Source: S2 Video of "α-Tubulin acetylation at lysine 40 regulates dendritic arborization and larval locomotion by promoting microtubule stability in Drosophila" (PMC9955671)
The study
The authors ask what acetylation of α-tubulin at lysine 40 does in Drosophila, using knockouts of the acetyltransferase Atat and mutations of lysine 40. One focus is the dendrites of larval class I dendritic arborization (da) sensory neurons.

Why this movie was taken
It is the atat16 mutant recording, paired with a control movie (S1 Video), for live imaging of dendrites in intact, ether-anaesthetised larvae under a coverslip. Green is mCD8-GFP, a membrane marker driven by 221-Gal4 in class I da neurons; microtubules are not labelled. The methods name the class I neuron ddaE, abdominal segment 3, but no cell is labelled in the frames. The caption says third instar, the methods say second instar. Single panel, confocal Z-stacks; the methods give about 10 s between stacks for 10 min, while the printed clock runs from 0 to about 11 min over 173 frames (about 3.8 s per frame if evenly spaced). Scale bar 30 µm.

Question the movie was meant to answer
Does the shape of the dendrites change over several minutes in an atat mutant and, if so, how and where?

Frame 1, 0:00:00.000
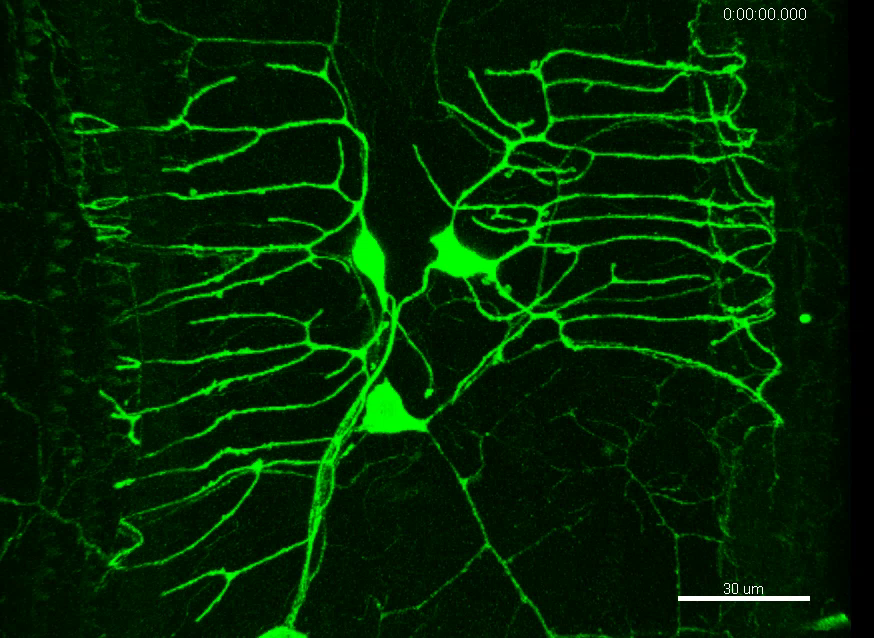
These are sensory neurons of the larval body wall, whose dendrites spread beneath the epidermis while their axons run in a shared bundle toward the central nervous system. The two upper cells have the comb-like arbors of class I da neurons: one sends parallel branches toward each side of the segment, so they are probably ddaD and ddaE. In other work these cells act as proprioceptors, their dendrites folding as the segment contracts during crawling. The third, triangular cell, with sparser, wandering dendrites, is probably a class IV neuron, which 221-Gal4 can also label weakly.

Microtubules support the dendrite shafts and carry cargo, while actin typically drives protrusion of fine terminals. Atat acetylates lysine 40 of α-tubulin inside the microtubule lumen, a mark associated with long-lived microtubules. This atat mutant tests whether losing the enzyme makes branches grow, retract or reshape differently over minutes.

The mutant has built elaborate arbors, with continuous main branches and no obvious fragmentation. Short twigs and nubs stud the shafts, some distal ends hook or loop near the arbor margins, and one fine process ends in a swelling beside the triangular soma. Those are candidate sites of change, but mCD8-GFP reports only membrane, and one frame cannot show which are moving.

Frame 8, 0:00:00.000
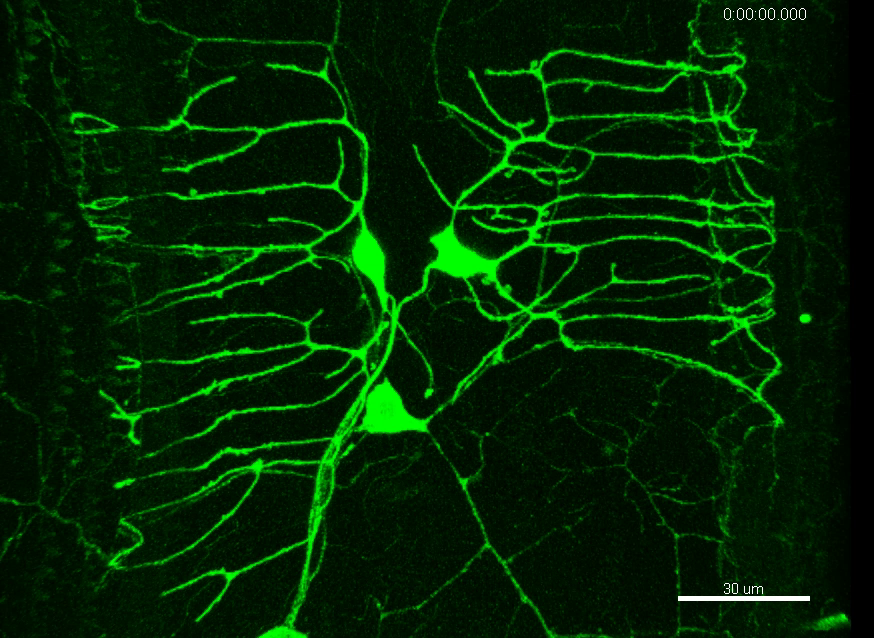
The neurons show no change here: every soma, shaft, side twig and looped distal end keeps the same shape and place, including the nubs beside the soma of the right-hand comb cell and the swollen tip near the triangular cell. The clock still reads zero, so these frames are probably the same first time point held on screen. This stillness therefore says nothing yet about whether dendrites lacking Atat are stable; it only fixes the starting shape. The useful comparison begins once the clock advances, when a terminal that lengthens, shortens or bends relative to its own branch point would be a real change, unlike a shift of the whole arbor with the body wall.

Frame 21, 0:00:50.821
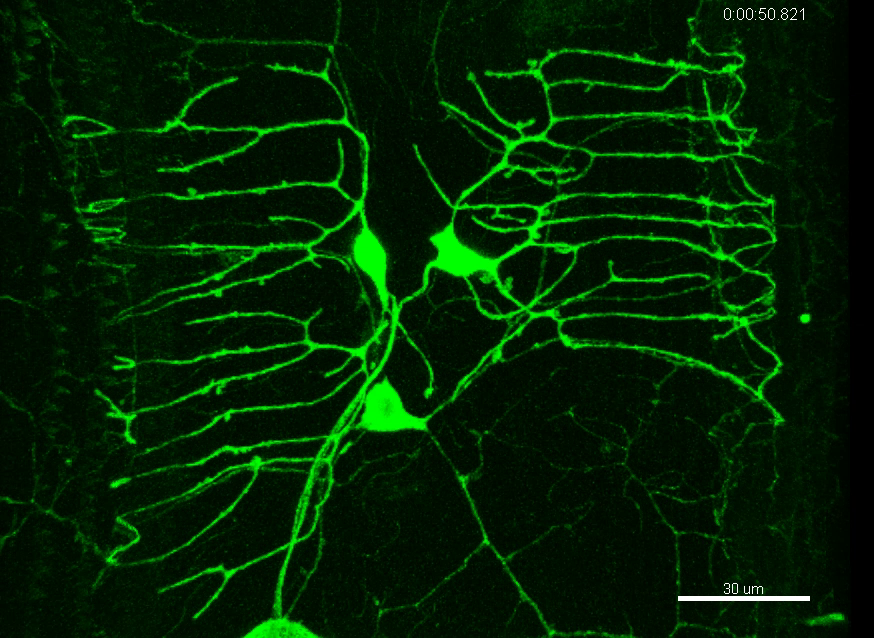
The comb-cell dendrites begin to push out small membrane protrusions while the body wall slides beneath the coverslip. A bud about half a micrometre wide appears on a shaft that was smooth, near the soma end of a left-hand branch. A slight shoulder on a ventral left-hand branch grows into a nub about 1 µm across, and the nub where the dorsal right-hand branch bends widens from about 1.3 to 1.8 µm. Those beneath the right-hand soma also enlarge. The buds swell out from the sides of intact shafts, as local outward bulging of membrane would do, and do not lengthen into thin twigs.

The larger movement is passive. Over these two stacks, about 25 s apart, the axon bundle below the triangular soma swings roughly 1–3 µm aside, uncovering a wavy dendrite that had overlapped it. The left-hand tips move outward together by about a micrometre while the right-hand arbor stays almost in place. The main shafts keep their branch points, and no long terminal clearly grows or retracts. Focus could alter the outline of one nub, but not easily of several on both arbors while neighbouring shafts stay sharp.

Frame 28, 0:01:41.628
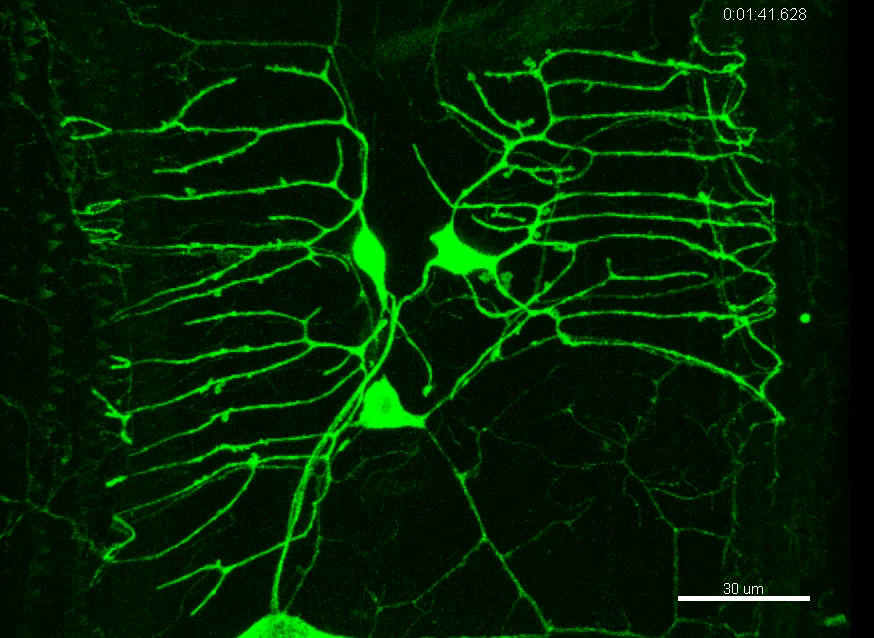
The mutant's dendrites keep swelling at local points along their shafts. The bud near the soma end of the left-hand branch reaches about 1 µm, the nub at the bend of the dorsal right-hand branch grows from about 1.8 to 2.4 µm, and another bud appears on a previously smooth ventral right-hand branch. The nubs beneath the right-hand soma become larger and rounder. Several sites enlarging together over 50 s suggests membrane and probably cytoplasm moving into the protrusions. The membrane marker cannot say whether actin, pressure or loss of internal support drives it.

The tissue creeps a little further: left-hand tips shift outward by about 1 µm and the triangular soma by about half that, while the right-hand outer margin barely moves. This uneven drift fits a body wall still settling, and the diffuse tissue texture emerging between the arbors suggests a small change in depth. A change in depth could affect how a single nub looks, but the shafts beside them do not widen. Against the drift, the long terminals keep their lengths, so in this atat mutant the visible remodelling is sideways swelling of 1–2 µm rather than branch extension.

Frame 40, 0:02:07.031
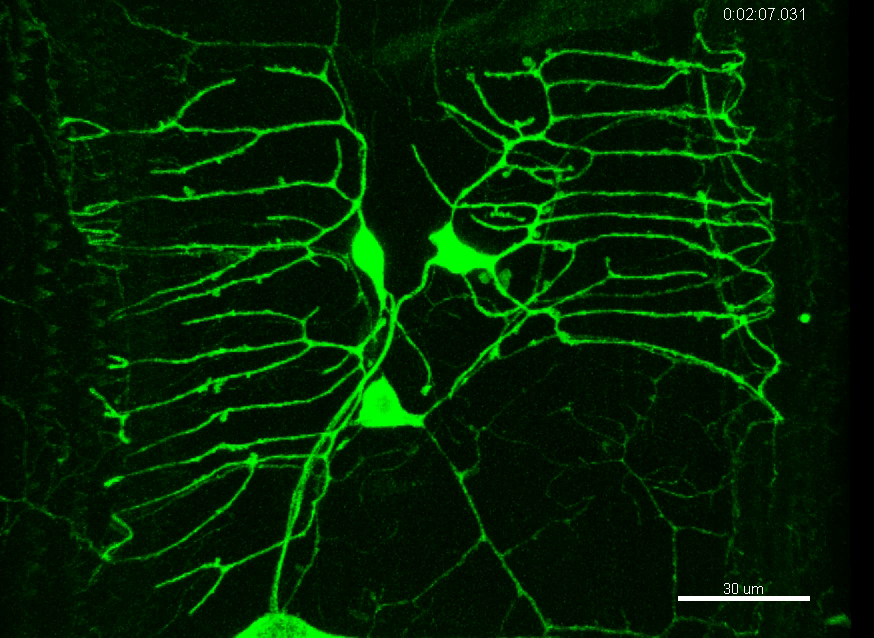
The protrusions on the comb-cell dendrites go on enlarging during a single new stack, while the long branches hold their shape. The larger nub beneath the right-hand soma is now a rounded lobe about 4 µm long, with a dimmer centre than its rim. The nub at the bend of the dorsal right-hand branch reaches about 2.6 µm. On the left-hand arbor, an older nub becomes two-lobed and the newer bud on the same branch grows to about 1.2 µm. A short twig inside the right-hand arbor also begins to thicken. A dim centre inside a membrane-marked rim is what a swollen, fluid-filled outgrowth would show, with no extension into a new twig.

The body wall continues to settle: the left-hand branches, triangular soma and axon bundle drift by up to about half a micrometre toward the left-hand margin. Measured from their own branch points, main terminals neither lengthen nor shorten detectably. At two minutes, then, shafts lacking Atat look stable but their sides are swelling at scattered points on both arbors.

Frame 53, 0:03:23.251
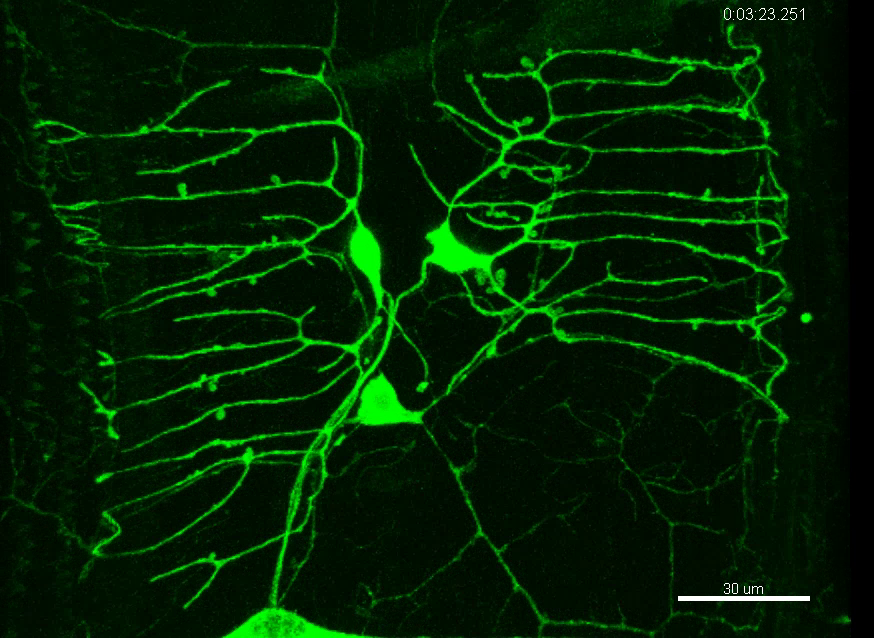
The body wall lengthens and carries both arbors outward, while the rounded swellings on the dendrites keep growing. Most of the movement falls between 2:07 and 2:58, probably because a segment muscle relaxes or a fold at the segment border opens; it blurs and doubles the somata in the 2:32 stack. The left-hand tips move outward by about 2–5 µm, most at the dorsal tip, and the right-hand tips about 3 µm the other way. Left-hand branches lengthen by roughly 5%, as passive stretch predicts. Thin processes that had lain across the distal right-hand arbor swing more than 10 µm to its margin, as an opening fold would do.

Unfolding cannot account for the swellings, because they enlarge in the inner arbor too. The two on one left-hand branch grow from about 1.8 to 2.2 µm and from 1.2 to 1.7 µm, and the one on a ventral branch from 1.3 to 1.8 µm. A third swelling appears on the shaft below the right-hand soma, and a short twig on the dorsal right-hand arbor becomes swollen toward its tip. The shafts that bear them stay continuous, so the mutant dendrites bulge locally without breaking or beading along their length.

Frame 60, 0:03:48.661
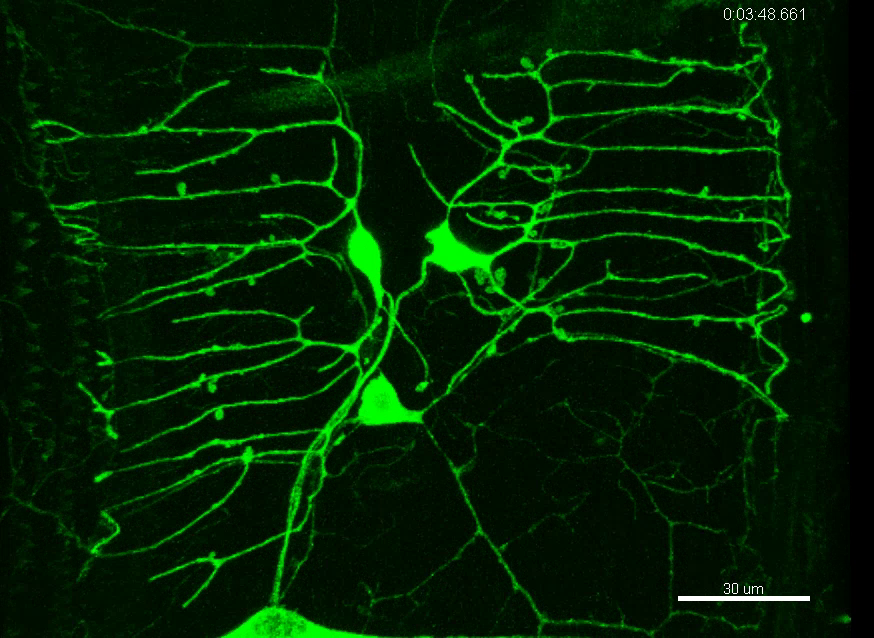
The body wall keeps extending, but more slowly and less evenly. In the one new stack, the dorsal part of the right-hand arbor's outer margin moves outward by about 1–3 µm, while its ventral corner and all three somata hardly move. The dorsal left-hand tips creep outward by about half a micrometre. Neighbouring right-hand tips and the thin processes crossing them shift together, so a fold at the segment border is probably still opening dorsally. This is easier to explain by moving tissue than by each dendrite growing on its own.

The rounded swellings persist on both arbors as the extension slows, so they were not a momentary product of the faster movement. The left-hand ones stand out from their shaft as balloon-like outgrowths, and several are fractionally larger, by about 0.05–0.1 µm across, which is close to the limit for one step. Those beneath the right-hand soma keep dim centres within brighter rims. The short forked branch and the swollen-tipped process keep their lengths, so the change in the neurons remains sideways swelling of the membrane.

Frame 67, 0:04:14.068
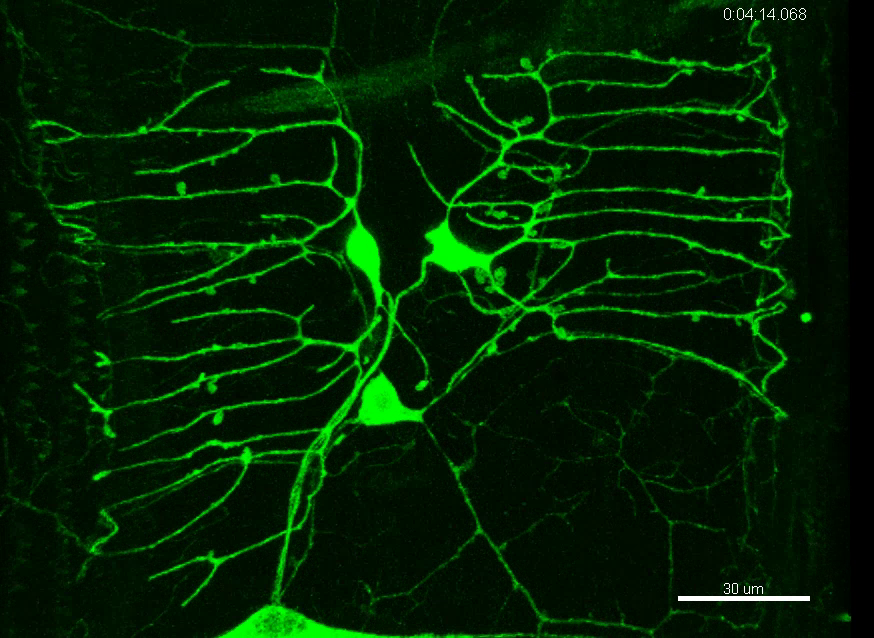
The fold at the segment border probably opens further at its dorsal end, pulling outward only the outermost stretch of the right-hand arbor. In the one new stack, the dorsal margin moves about 2 µm farther from the soma, while the middle of the margin, its ventral corner and all three somata hardly move. Extension confined to the border fits unfolding better than uniform stretch, and neighbouring tips and thin crossing processes again shift together, which argues against separate growth. A few left-hand tips also creep outward by about half a micrometre.

In the quieter inner arbor the swellings continue to fill. The two on one left-hand branch widen to about 2.4 and 1.9 µm, and the smaller one shows a bright rim around a dim centre, as do those beneath the right-hand soma. Such outlines fit membrane stretched around a swollen interior. Because these sites move little with the border, their growth looks like the neuron's own local change and not tissue unfolding. The short forked branch keeps its length and no long terminal clearly grows or retracts.

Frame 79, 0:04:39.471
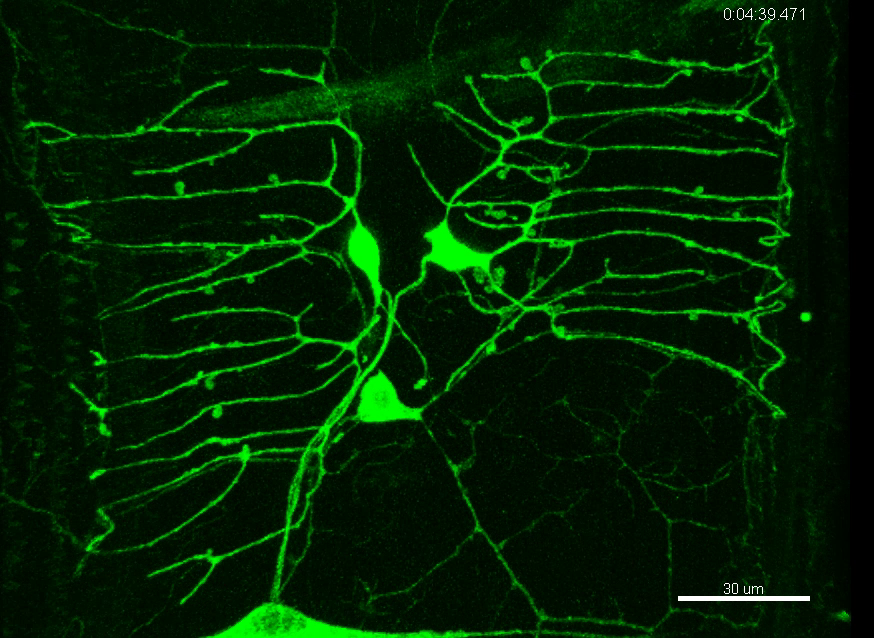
The body wall now extends mainly on the left-hand side, so the segment seems to be relaxing unevenly, one border after the other. In the one new stack, the outermost dorsal tip of the left-hand arbor moves about 1.5 µm farther from its nearly stationary soma, and several ventral tips move about 1 µm. Side swellings midway along the same branches shift by only about a third of a micrometre. Displacement that grows toward the border fits stretch or unfolding of the tissue better than growth at single tips. The right-hand margin has nearly stopped moving.

The neurons' membrane goes on remodelling locally. On a right-hand branch, an upright finger-like protrusion rounds up into a ball about 2 µm across on the same site, which suggests that a slender outgrowth is being inflated and not simply turned. Other swellings on both arbors persist at about the same size, and those beneath the right-hand soma still show dim centres. No shaft breaks or loses a branch.

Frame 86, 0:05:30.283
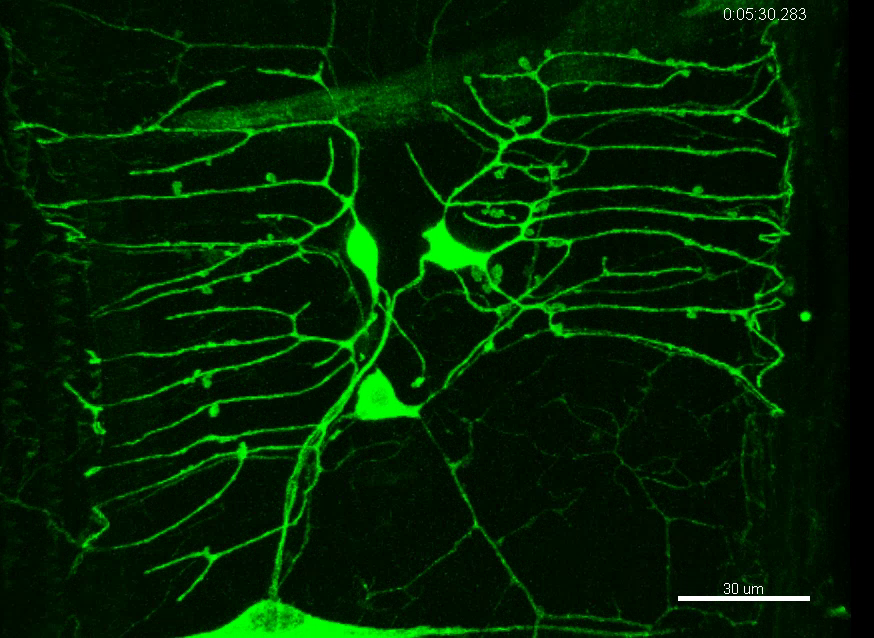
The body wall keeps extending at the left-hand border, so this side is still opening while the right-hand side has almost settled. Over two more stacks, the outermost dorsal tip moves about 2 µm outward together with the nearby fork, and several ventral tips 1–1.4 µm, whereas the left-hand soma and the swellings midway along those branches shift only about half a micrometre. Serrated tissue beyond the tips also becomes clearer, which fits a border fold opening or rising into focus.

The swellings enlarge over the same 50 s at sites well away from that border. The one near the soma end of the left-hand branch grows from about 2.0 to 2.2 µm, those on a ventral left-hand branch and on two right-hand branches grow by a similar amount, and the short twig inside the right-hand arbor has broadened into lumpy lobes. The third swelling below the right-hand soma also fills out. Without Atat, the long shafts stay intact while membrane collects in rounded outgrowths along them and in short twigs that swell in place.

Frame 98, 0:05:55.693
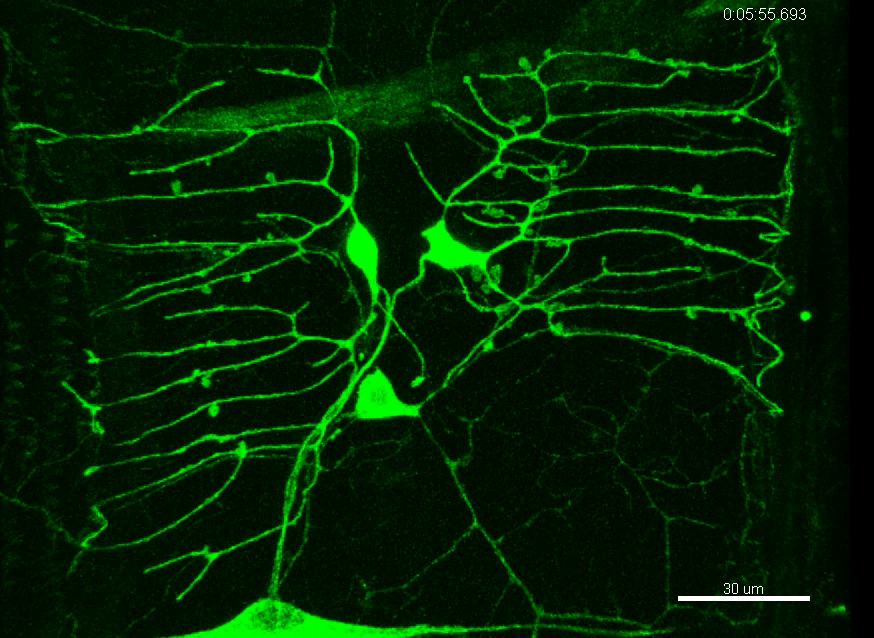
The body wall has nearly paused, so the segment may be approaching its relaxed length on both sides. In the one new stack, the outermost dorsal tip of the left-hand arbor and several ventral tips creep outward by only about 0.3–0.5 µm, while the somata and the right-hand margin stay essentially in place.

With the tissue this quiet, the neurons' own behaviour is easier to judge. The forked branch keeps its length and no shaft loses a branch. The rounded swellings persist on both arbors, including those with dim centres beneath the right-hand soma. A few, such as the one on a ventral left-hand branch, are slightly larger, but most change by no more than the measurement can resolve over 25 s. Their enlargement in this atat mutant is therefore slow, a matter of minutes, and none collapses back into the shaft. That differs from the short-lived blebs of many other cells, which usually inflate and retract within a minute or two.

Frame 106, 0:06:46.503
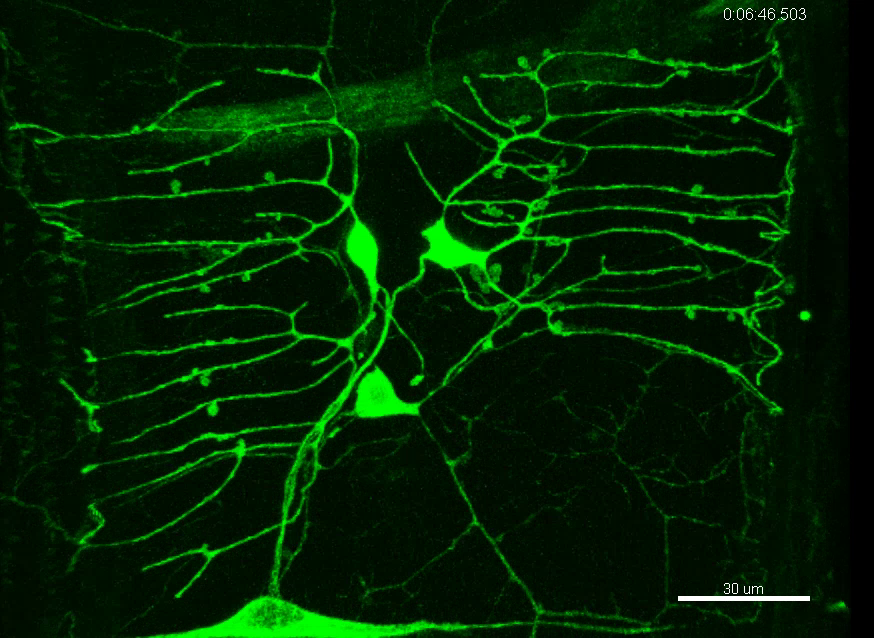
The swellings along the mutant dendrites keep growing while the left side of the segment relaxes at a slow pace. Over two more stacks, the one near the soma end of a left-hand branch widens by about 0.15 µm to 2.3 µm, and those on a ventral left-hand branch and two right-hand branches enlarge by a similar amount. Beneath the right-hand soma, the lower swelling expands until it abuts its neighbour, so the two form a chain of lobes. The swollen short twig within the right-hand arbor is lumpier. Growth at many separate sites fits membrane accumulating locally along each arbor, and none of them sends out a twig.

The outermost dorsal left-hand tip and several ventral tips creep outward by about 0.5–0.7 µm, so the earlier suggestion that the segment was nearing its final length was a little early. The somata and most of the right-hand margin barely move, and several tips shift together near the border, which fits tissue opening better than growth of single dendrites. The forked branch keeps its length.

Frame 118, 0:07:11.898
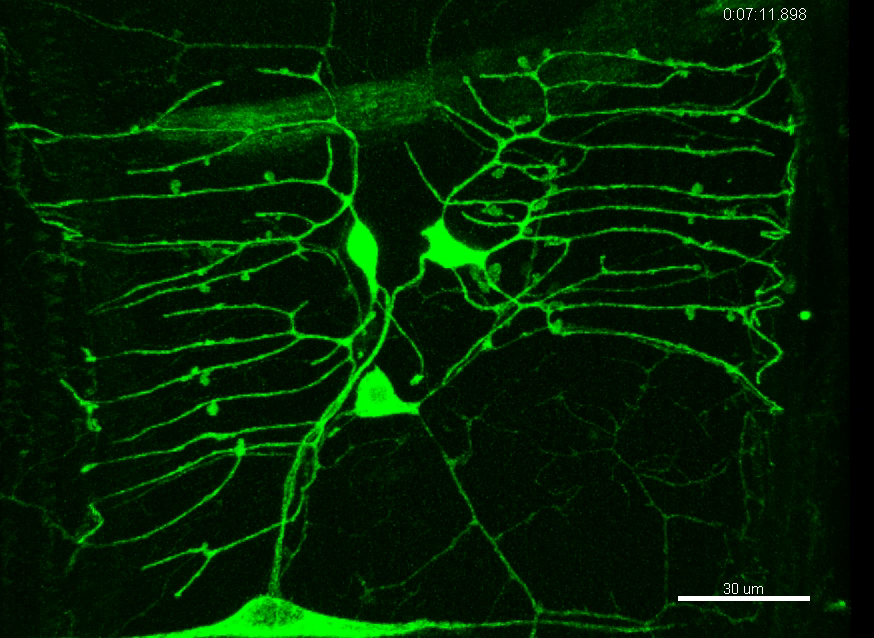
The tissue carrying the dendrites barely changes over this one new stack, so the segment has nearly stopped relaxing for now. The left-hand tips creep outward by only about 0.2–0.3 µm, and the three somata and most branch points stay in place. A similar lull earlier was followed by more creep, so this need not be the final length.

With so little stretch, slow change in the neurons is easier to separate from movement. Two swellings on the right-hand arbor enlarge a little, one midway along a branch and one on a ventral branch near the margin, where it widens from about 1.9 to 2.1 µm. A faint bump also rises from a smooth stretch of another right-hand shaft. The larger left-hand swellings do not measurably change over 25 s. Swelling therefore does not need tissue stretch at that moment, and it proceeds at different rates at different sites. The forked inner branch keeps its length, and no swelling disappears or becomes a twig.

